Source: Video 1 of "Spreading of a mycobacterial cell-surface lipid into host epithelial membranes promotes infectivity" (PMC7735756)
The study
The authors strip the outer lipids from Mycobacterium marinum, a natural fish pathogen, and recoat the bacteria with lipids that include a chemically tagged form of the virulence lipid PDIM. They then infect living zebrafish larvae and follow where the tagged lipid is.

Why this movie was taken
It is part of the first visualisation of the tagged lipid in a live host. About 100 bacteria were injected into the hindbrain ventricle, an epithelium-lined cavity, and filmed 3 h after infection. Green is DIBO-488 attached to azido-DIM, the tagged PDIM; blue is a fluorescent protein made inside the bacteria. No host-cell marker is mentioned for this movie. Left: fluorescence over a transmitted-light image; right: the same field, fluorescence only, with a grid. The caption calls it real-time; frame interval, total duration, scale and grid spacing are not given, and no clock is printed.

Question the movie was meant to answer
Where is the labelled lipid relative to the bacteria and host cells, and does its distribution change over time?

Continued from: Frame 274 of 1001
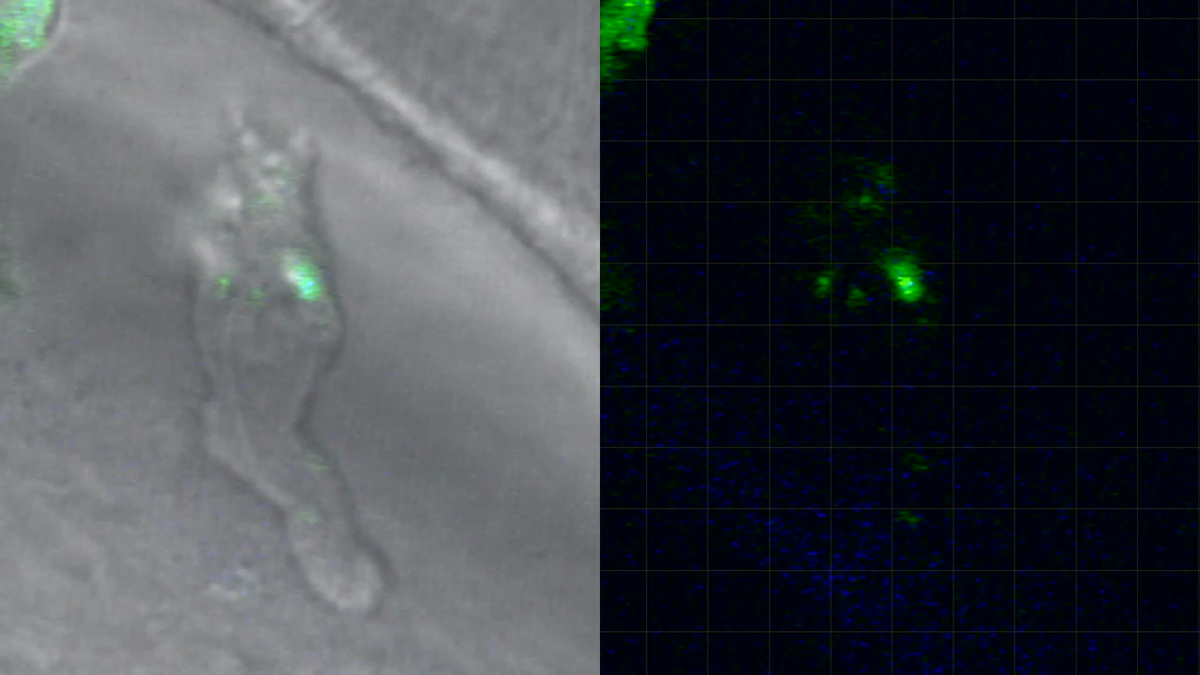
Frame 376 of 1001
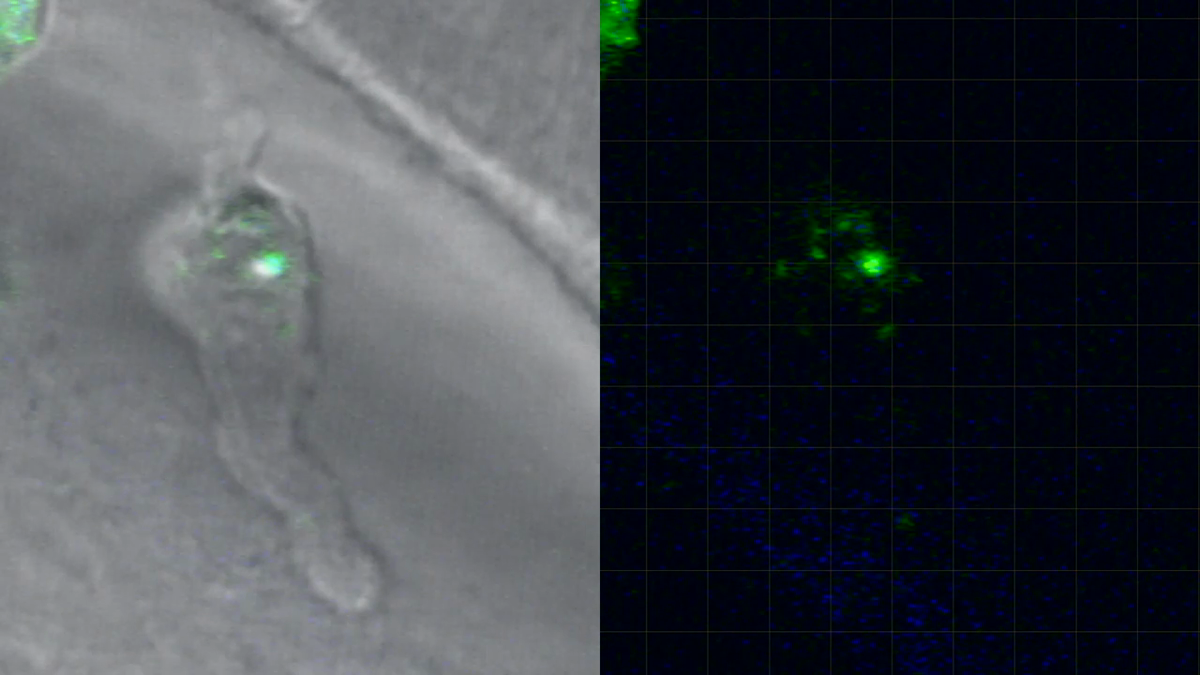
The phagocyte has switched its main protrusion from the tip to its flank. The earlier bulge spreads steadily into a broad, smooth lobe while the finger-like projections collapse into a thin, crooked stalk. Actin growth probably now favours the flank, though pressure-driven blebbing could also make such a lobe. The arm's end stays put, so the cell is still not clearly crawling.

The two converging azido-DIM spots do not fuse. They pass side by side and separate: the one from the arm carries on into the vesicle-rich end, while the marginal one continues toward the arm. Two neighbouring spots moving in opposite directions are hard to explain by focus or by one shared flow, so separate transport of lipid-bearing vesicles becomes more likely.

As the tip withdraws, the vesicle-rich cytoplasm draws back around the bacterial body, which becomes compact and round, probably by tilting, with azido-DIM still intense at its core. The lipid mesh sharpens into an arc of patches, then gathers closer to the bacterium. Most lie among vesicles rather than in the outer lobe, which favours internal compartments over evenly labelled plasma membrane. One arc patch is bacterial: protein signal and azido-DIM brighten together there, then dim. The arm spots mostly fade in place, probably by leaving focus.

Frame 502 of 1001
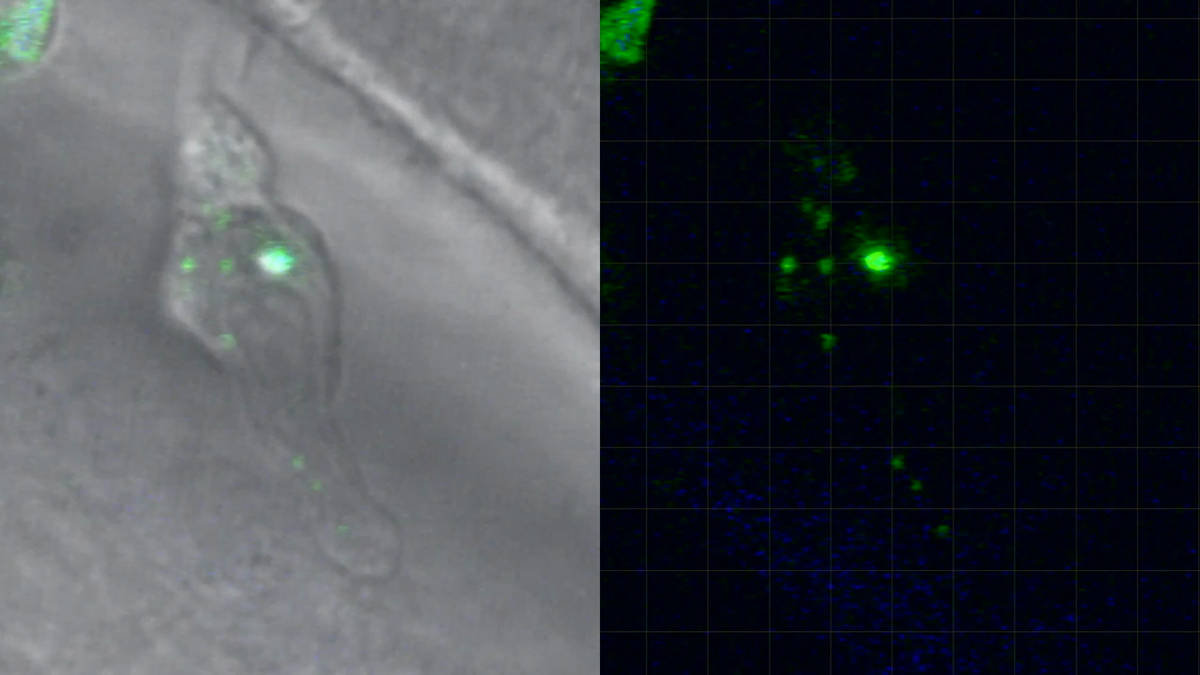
The phagocyte is switching protrusions again, and its far arm is starting to retract. The collapsed tip swells steadily into a bulb that fills with vesicle-rich cytoplasm, joined to the body by a narrow neck and carrying an extended process, while the flank lobe flattens. Cortical contraction probably drives cytoplasm through the neck, with actin assembly extending the tip.

The bacterial body stays below the neck, with intense azido-DIM over bacterial signal, so it is not carried along with the vesicles. Faint lipid mesh does enter the bulb, consistent with small labelled vesicles moving with the flow.

Discrete azido-DIM spots without clear bacterial signal sharpen late across the flank, two of them at its margin, which weakens my earlier point that the lobe lacked label. In the arm, a lipid spot moves steadily toward the body and others follow. The arm's end pulls in slightly later, so retraction explains part of this; the leading spot travels farther, suggesting added vesicle transport or cortical flow. Earlier anchoring has probably loosened.

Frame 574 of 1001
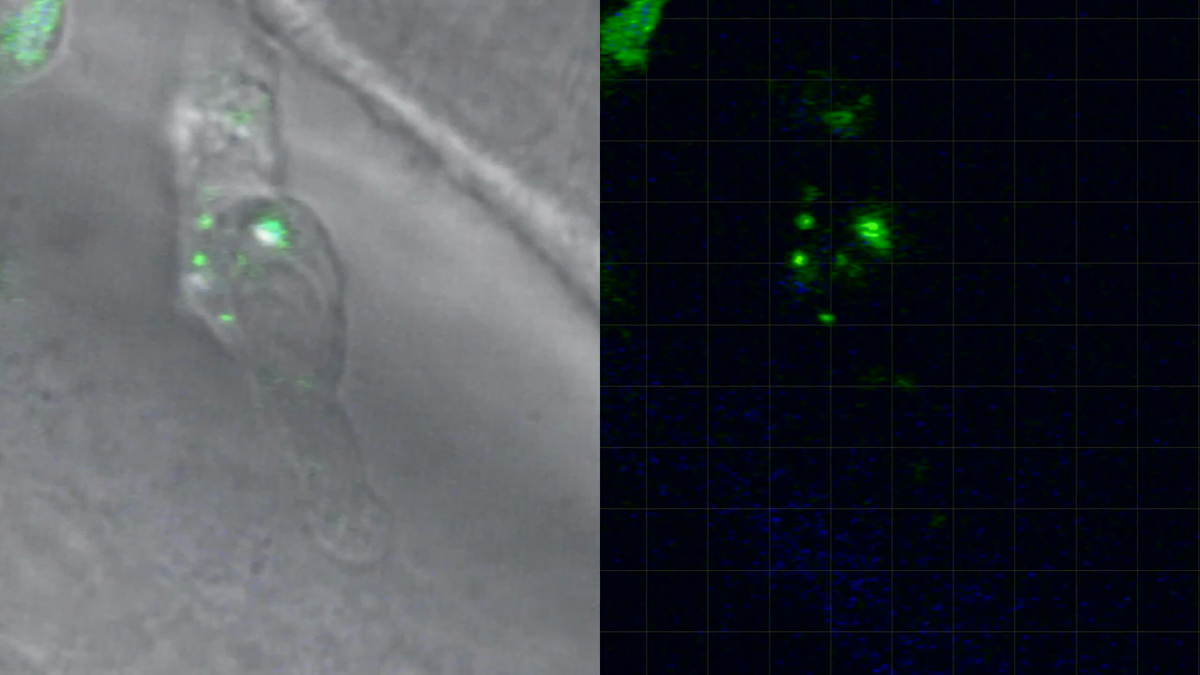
The phagocyte now appears to be moving as a whole toward the bulb end. The bulb advances and widens with vesicle-rich cytoplasm, the body follows, and the far arm narrows and draws in slightly. Actin assembly in front and actomyosin contraction behind would produce this pattern; the ventricle wall stays nearly still, so tissue drift explains little of it.

Two azido-DIM patches at the neck part company: one passes steadily up into the bulb while its neighbour lags, supporting flow of labelled vesicles through the neck. The bacterial body also shifts toward the neck, mostly late, but stays below it. Its azido-DIM becomes more oblique and uneven, probably by tilting.

Bacterial signal with little azido-DIM emerges late at the flank, beside the marginal lipid spots, and is probably the second bacterium coming back into focus. A much fainter bacterial patch shows around the lipid cluster in the bulb, possibly the one last seen in the arc of vesicles.

The leading arm spot keeps travelling to the arm's base, much farther than the arm's end or the body moves, which strengthens the case for vesicle transport or cortical flow. It then blurs, probably leaving focus. The flank lipid spots persist and one more sharpens, without showing new lipid release.

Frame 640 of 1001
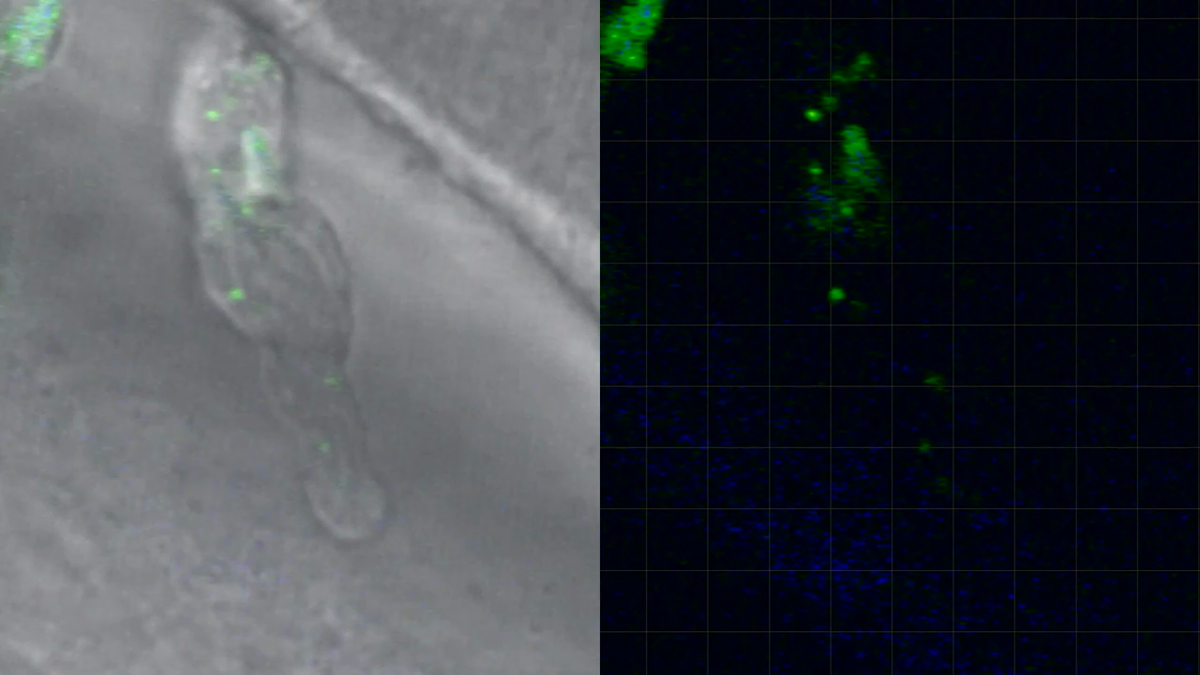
The phagocyte is now pulling its bacterial cargo through the neck into the advancing bulb. The bulb lengthens steadily, the neck widens and the arm's end draws in, consistent with actomyosin contraction behind driving cytoplasm forward. I said the bacterial body was not carried with the vesicles; it has now followed, after a delay that may reflect its bulk.

As it passes, it changes from compact and bright to long, upright and dimmer, mostly midway. Tilting, perhaps aided by alignment with flow and some focus change, fits better than lipid release.

Early in the interval bacterial signal appears in three places at once: in this body, in the flank patch and, faintly, under the lipid cluster in the bulb. The cell therefore probably holds at least three bacteria or clumps. Azido-DIM spots stream forward unequally: two near the front pull ahead, another keeps pace with the bacterium, and the lowest flank spot advances only modestly. The flank bacterial patch travels just beside the pace-keeping spot, so that spot may adjoin the second bacterium rather than being host lipid alone.

The arm-base spot stops advancing and falls behind, while lower arm spots move largely with the retracting arm. Labelled lipid thus follows local motion, without clear new spreading.

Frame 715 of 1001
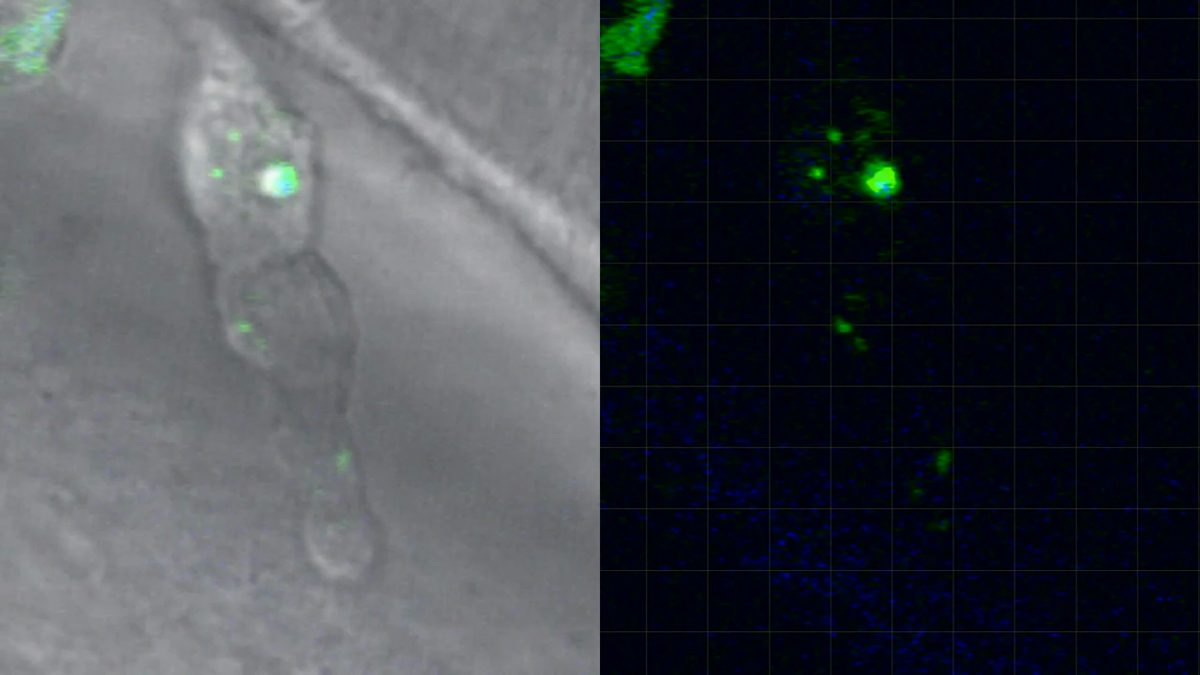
The phagocyte's advance has stalled and partly reversed. Its blunt front withdraws into a tapered point, while the neck, lower body and arm's end shift back together, mostly in two steps, with the ventricle wall nearly still. That coordination suggests the cell slipped or was pushed back, perhaps after weakened anchorage, rather than simply extending its arm.

The neck moves back farther than the cargo, so cytoplasm is still gathering around the bacteria in front. The bacterial body shortens early from an upright, dim form to a compact, intense one, then shifts to the margin. This supports tilting and refocusing over the lipid loss its earlier dimming might have suggested.

The azido-DIM spot I thought might coat the second bacterium stays sharp while the nearby bacterial patch changes position around it and fades, so the spot is more likely adjoining host lipid.

The uppermost arm spot moves steadily outward, about twice as far as the arm's end, suggesting lipid-bearing vesicles can travel either way.

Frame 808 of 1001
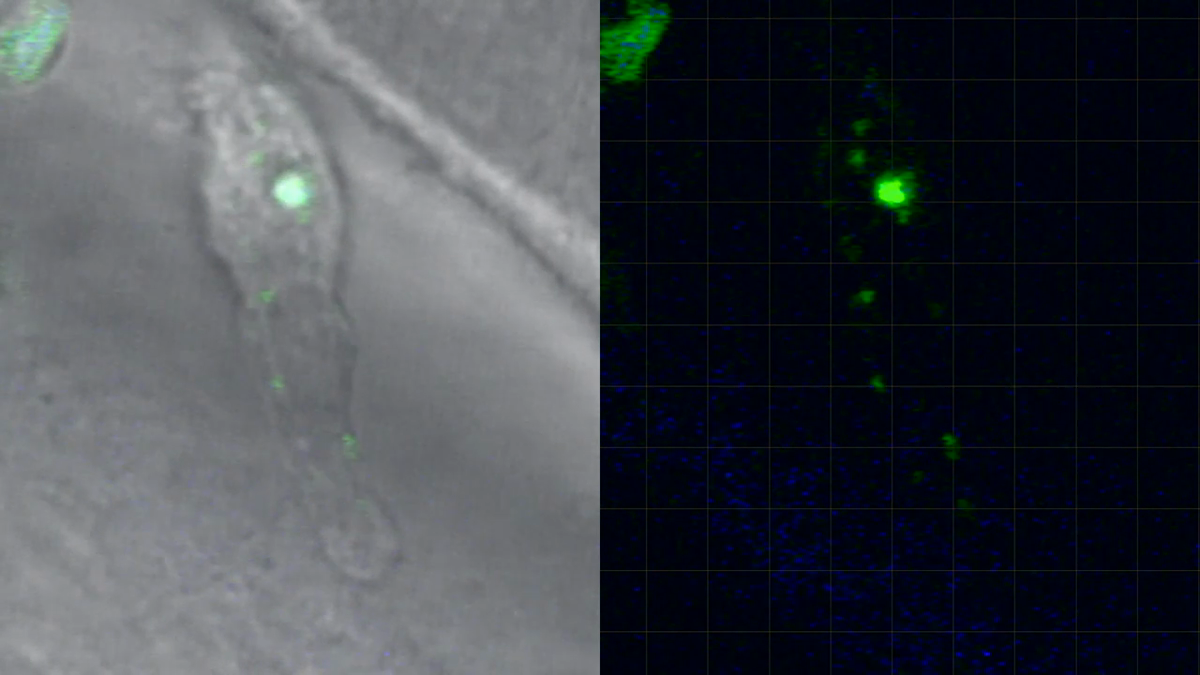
The phagocyte's front keeps withdrawing, and its vesicle-rich cytoplasm pushes back into the lower body. The tapered point collapses late into a ragged, ruffled edge, while the neck slides down and the clear region behind it becomes longer and narrower. The arm's end stays nearly level, so this looks more like internal redistribution than crawling, probably driven by cortical contraction at the former front.

The upper body also shifts toward the ventricle wall, more than its bacterial cargo does, leaving the bacterium deeper inside the cell. Its azido-DIM stays compact and intense, with no sign of net loss.

Two neighbouring lipid spots below the neck separate: one moves steadily outward while the other lags, then blurs. The lower arm spots shift modestly toward the body, so labelled lipid moves in opposing directions. Vesicle transport could do this, but the outward spot travels about as far as the neck, so stretching or cytoplasmic flow may suffice.

The flank bacterial patch disappears early. A faint one appears late near the ruffled front, well away from where the flank patch faded, so it is more likely the bacterium glimpsed in the bulb than the second one returning.

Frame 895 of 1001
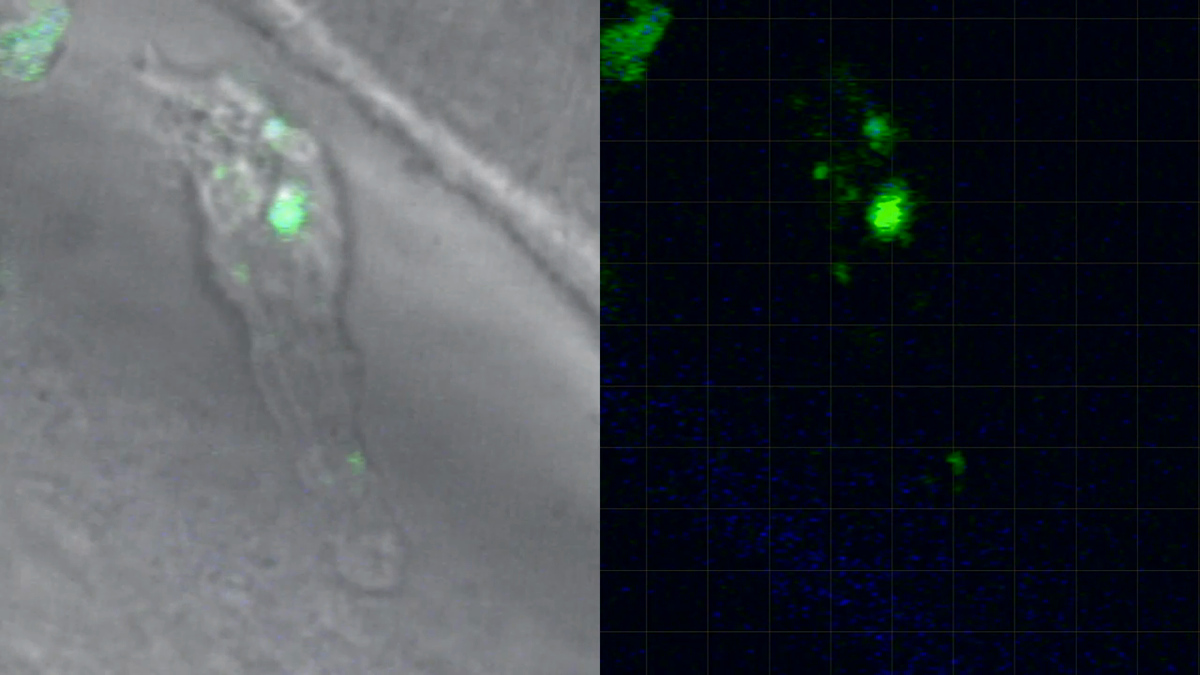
The phagocyte is throwing out a new process from its ruffled former front while keeping its bacterial cargo inside. The ragged edge draws out late into a thin, pointed projection, probably actin-driven, and rounded vesicles become clearer behind it. The arm's end shifts only slightly outward, so the cell is reshaping rather than clearly crawling.

The bacterium near the front comes fully into view. Its bacterial protein signal strengthens first and azido-DIM around it brightens later, as expected if it is entering focus with its lipid slightly to one side or at another depth. Its position suits the bacterium seen earlier among the tip vesicles and in the bulb better than the second body, which was last seen at the flank. The first body enlarges and elongates as it settles slightly deeper, probably through tilting or refocusing.

Two azido-DIM spots below the neck drift outward a little, then reverse toward the body. The outer one, which had moved outward before, travels farther inward while fading; the nearer one stays sharp. A spot on the arm's opposite margin ends slightly farther out with the arm's end. Such bidirectional movement fits lipid-bearing vesicles or local cytoplasmic flow, without clear net spreading. Other spots sharpen among the vesicles, without clear bacterial signal.

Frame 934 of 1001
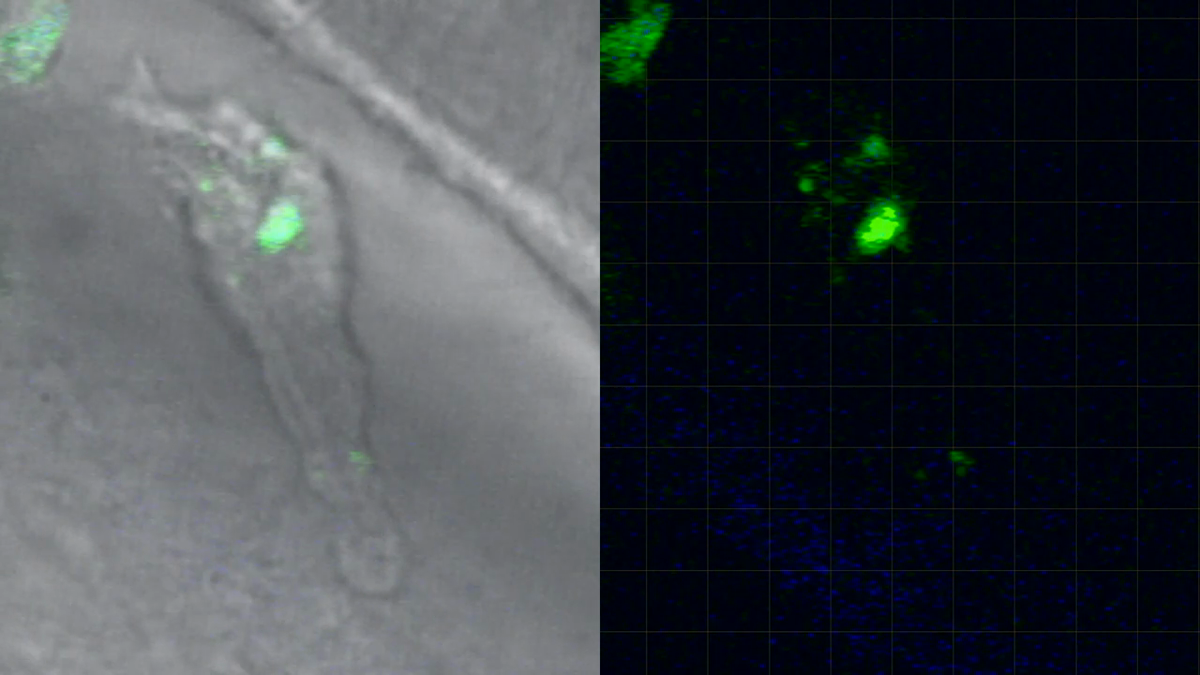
The phagocyte is drawing its vesicle-rich front back toward the body while its new process broadens and forks sideways, probably through cortical contraction behind and actin assembly at the tip. Both visible bacterial cargos and the neighbouring lipid spot shift gradually toward the arm, but the lower flank spot and the arm's end hardly move. The front is therefore being compressed, and this is not whole-cell crawling.

The first bacterial body turns into an oblique oval by mid-interval and then stays so, its azido-DIM still intense, as expected of a bacterium or clump pivoting in its phagosome. The bacterium nearer the front remains in view with bacterial signal and lipid together, giving no sign of digestion or of its coat being stripped.

The azido-DIM spot across from them moves slowly away from the bacteria as it shifts with the cytoplasm, probably carried by the reshaping flank, though vesicle transport could contribute. Small spots around it come and go without clear bacterial signal, so labelled lipid persists in host compartments without evident net spreading.

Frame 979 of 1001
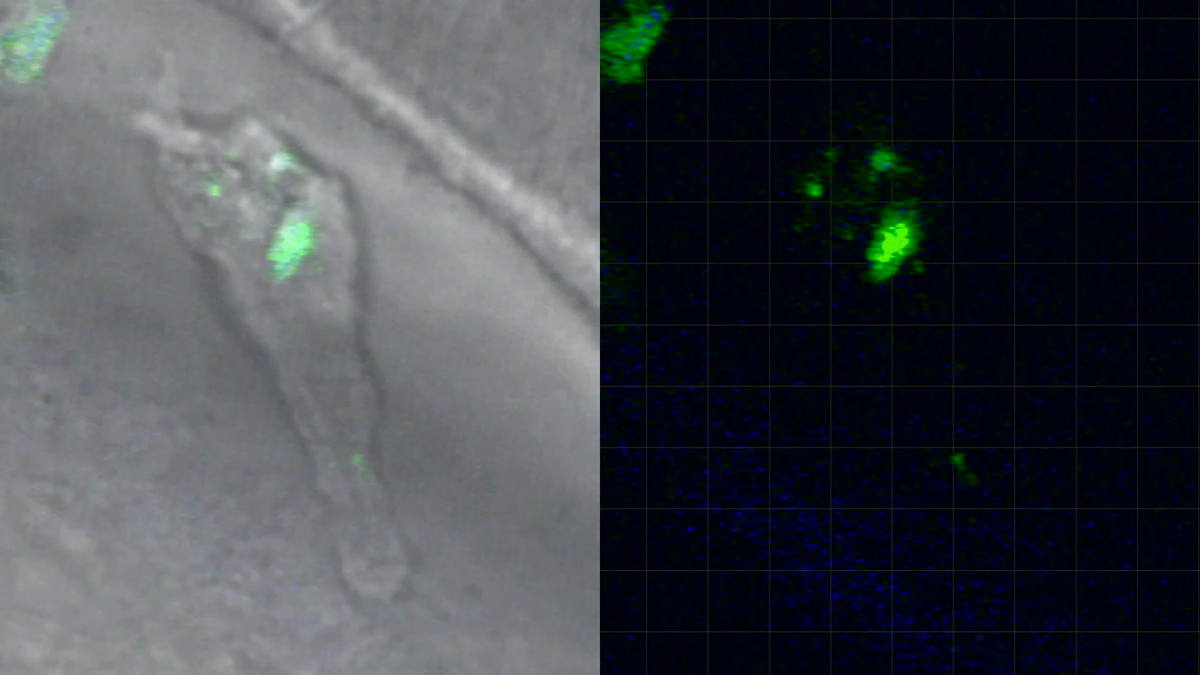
The phagocyte is smoothing its ragged flank into a rounded margin around the vesicle-rich cytoplasm, while the forked process resolves into a slender upright branch and a short stub. Ruffles probably collapse as cortical tension redistributes, with actin still supporting the upright branch, although a focus change could sharpen the margin.

Both bacterial cargos continue gradually toward the arm, the first slightly farther, while the arm's end shifts only a little. This extends the earlier internal redistribution without clear crawling. The first body lengthens along the cell's axis, with bacterial signal still visible under intense azido-DIM, so it is probably tilting into the focal plane or aligning with the cytoplasm, not shedding its coat.

The lipid spot across from the bacteria moves slightly with the front. The faint lower flank spot fades early, and the arm spots dim but hardly move, probably leaving focus. Host-associated azido-DIM therefore persists away from bacterial signal, without evident net spreading.

